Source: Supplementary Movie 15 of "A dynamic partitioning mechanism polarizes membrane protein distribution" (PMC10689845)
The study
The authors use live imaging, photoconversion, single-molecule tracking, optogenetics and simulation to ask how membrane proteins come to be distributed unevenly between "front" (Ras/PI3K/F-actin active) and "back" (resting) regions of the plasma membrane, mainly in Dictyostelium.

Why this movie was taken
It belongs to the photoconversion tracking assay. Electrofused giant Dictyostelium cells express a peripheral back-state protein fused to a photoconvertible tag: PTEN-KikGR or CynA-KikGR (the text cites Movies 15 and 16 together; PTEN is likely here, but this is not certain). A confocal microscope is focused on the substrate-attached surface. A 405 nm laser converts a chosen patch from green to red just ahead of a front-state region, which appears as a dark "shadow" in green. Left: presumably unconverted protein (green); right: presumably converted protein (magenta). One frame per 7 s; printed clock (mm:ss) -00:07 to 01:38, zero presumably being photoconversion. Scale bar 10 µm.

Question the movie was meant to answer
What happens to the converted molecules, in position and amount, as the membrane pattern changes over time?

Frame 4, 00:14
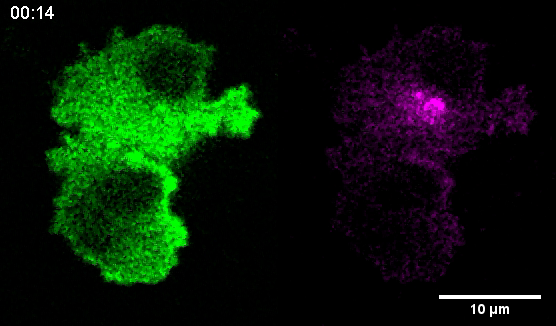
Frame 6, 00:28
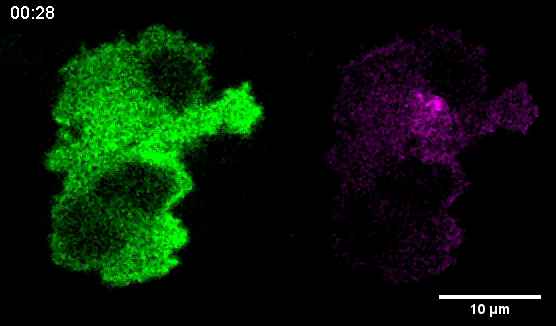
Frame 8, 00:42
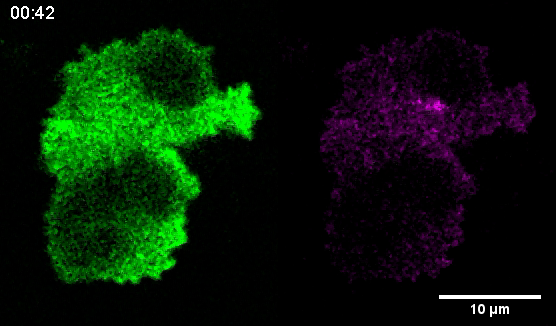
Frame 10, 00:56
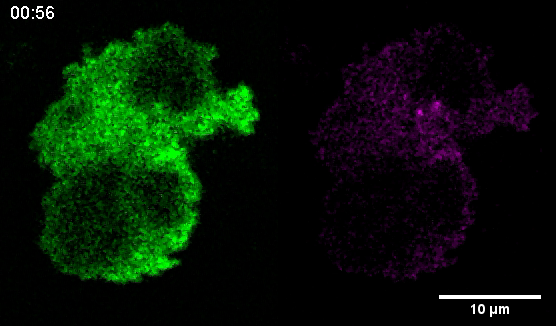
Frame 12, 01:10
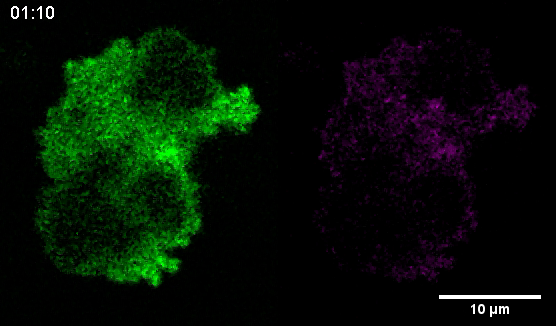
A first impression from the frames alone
A long-lived spot of marked protein is not swept out by the front and appears to re-brighten before it arrives. Most of the cohort leaves the patch within seconds. A spot under about 1 µm stays in place, appears as two weak spots at 00:56, looks compact and brighter at 01:03, weakens by 01:10, and is still there after the upper depleted zone has passed over it (01:24 to 01:38). A bound lifetime of a few seconds, as reported for PTEN, predicts neither a remnant lasting 98 s nor late brightening, because no new molecules are converted after the pulse. Marked protein must therefore have re-concentrated there or moved back into focus. Candidates are a vesicle or endocytic structure shifting in z, an immobile aggregate or laser-crosslinked protein, or a micro-island of resting membrane that resists the front. Noise could explain the brightening in a single frame, but not the persistence.

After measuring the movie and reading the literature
A marked spot stays after its cohort leaves
After a patch of a membrane protein is colour-marked and nearly all of it leaves, one fixed spot under a micrometre wide stays for at least 98 seconds and brightens once as the activity wave reaches it; a fixed spot also stays in the one movie of a second such protein, and what holds the protein there was not tested.

In this assay a patch of a resting-membrane protein is colour-converted just ahead of an activity front, to learn whether the protein slides along the membrane or drops off it. The first reader assumed PTEN; the supplement names CynA-KikGR.

What cannot be settled comes first: no z-stack, membrane marker or inert-tag control exists in these files, so the cause of the spot is inferred.

The observation holds. Almost all marked CynA leaves, but one spot 0.7-0.9 µm wide remains to the last frame, within about 0.4 µm of one position. It is absent before conversion and at 98 s stands at 53 against 6 around it. It is the strongest persistent red point in the cell. At 01:03 it is 69% brighter than the mean of its neighbouring frames; at matched brightness no other red location exceeds 44%, and the cell as a whole does not brighten. The front covers the spot about one frame later. Bleed-through is too small to explain it. The second spot at 00:56 lasts one frame.

Persistence repeats, giving 2 of 2 shuttling-protein cells. In the PTEN movie a point inside the converted square averages 167 from 00:49 to 01:52, while no other point exceeds 83. Brightening does not clearly repeat: the PTEN step at 00:49 is within matched noise, marked material lay nearby one frame earlier, and its surround also brightens later. So brightening stands at 1 of 2. The lipid-anchored movies cannot serve as negatives, because their patches persist.

The interpretation is partly right. A few seconds of binding is the wrong yardstick: the paper fits a slow PTEN component of 56.5 s in back and 24.7 s in front membrane, and none for CynA. Long binding alone should still spread the molecules, which is not seen (inference). I favour a small fixed structure, such as an endosome, fold or cluster, lit by the 405 nm beam, with a focus shift at 01:03 (about 50%). A laser-made aggregate is the main rival (25%). A resistant membrane island has some green signal in its favour, but green at the CynA spot is unremarkable late on.

Supplementary Fig. 9b shows this cell with the spot visible but unmarked and unsegmented, while the text says the protein vanished. Roughly 2% or less of the initial excess remains (estimate), so the shuttling conclusion stands. Converted receptors in endosomal puncta are reported elsewhere. This is a real, modest, undescribed detail in two cells.

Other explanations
1. Immobile aggregate or light-crosslinked protein made by the 405 nm pulse (about 25%). For: both spots lie inside the converted area. Against: one iteration at 1-2% laser power and an mKikGR tag; does not by itself explain the CynA brightening. No inert or fixed-cell control exists.
2. Micro-island of resting membrane that resists the front (about 15%). For: green excess at the CynA spot in some frames (frame 7 blob rank 99.9%, frames 10-11 about 99%), and green above its surround at the PTEN spot in most frames 9-17 (for example 98 vs 35 at frame 10; a check, noisy, panel registration only r = 0.48). Against: at CynA frames 15-16 green is unremarkable (rank about 77%) and at PTEN frame 18 it is below its surround (50 vs 83) while red persists.
3. Ventral adhesion or actin-associated site (about 8%). Stationary ventral foci are known in Dictyostelium; no marker was imaged.
4. Noise, compression, bleed-through or clipping (about 2% for CynA persistence). Checks argue against it for persistence, a check for frame 11. For the PTEN step at 00:49 noise is NOT excluded.
5. Long-bound molecules alone. The paper's slow PTEN component is 56.5 s in back and 24.7 s in front, so survivors are expected, but they should spread rather than sit in one spot (inference).

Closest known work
PMC6706155 (passages opened) is the nearest: after 405 nm conversion of Dendra2-tagged receptors, TIRF shows small puncta read as endosomes containing converted receptors, cleared by 20 min. Same: converted protein in small puncta after the pulse. Differs: receptors in another cell type, no activity wave, no brightening. Left as new: the same kind of remnant for two shuttling back-state proteins (1 cell each), outlasting a front, with one brightening in CynA.
PMC10689845 (source; passages opened): same spot visible in Supplementary Fig. 9b, not described or measured.
PMC9197732 (review, passages opened): stationary ventral foci in Dictyostelium, some long-lived; actin and adhesion proteins, not CynA or PTEN.
PMC3542079 (passages opened): several PTEN binding states with different mobility and lifetime; single molecules, no fixed cluster.
Search leads only, not opened: PMC6203803, PMC4161299, PMC8855053, PMC2872819.

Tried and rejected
PTEN rise as an independent repeat of the brightening: withdrawn; +89 is inside matched noise (maximum +126).
Noise as the cause of the CynA brightening: tested against matched red apertures. The green channel is noisier (99.9th percentile +104% at 90-140) and would not have excluded a +69% change; red is the relevant channel.
Red-green co-variation as proof of focus shift: dropped, within the null.
Green bleed-through: too small.
Clipping: frames 2-7, so no decay curve is claimed there.
Whole-frame brightening at 01:03: rejected, cell red mean falls 15.9 to 14.7. Part of the drop after frame 11 is shared with dimming of the whole cell.
PKBR1 and Gβγ as negative controls: not usable.
Movies 13 and 14: irrelevant.

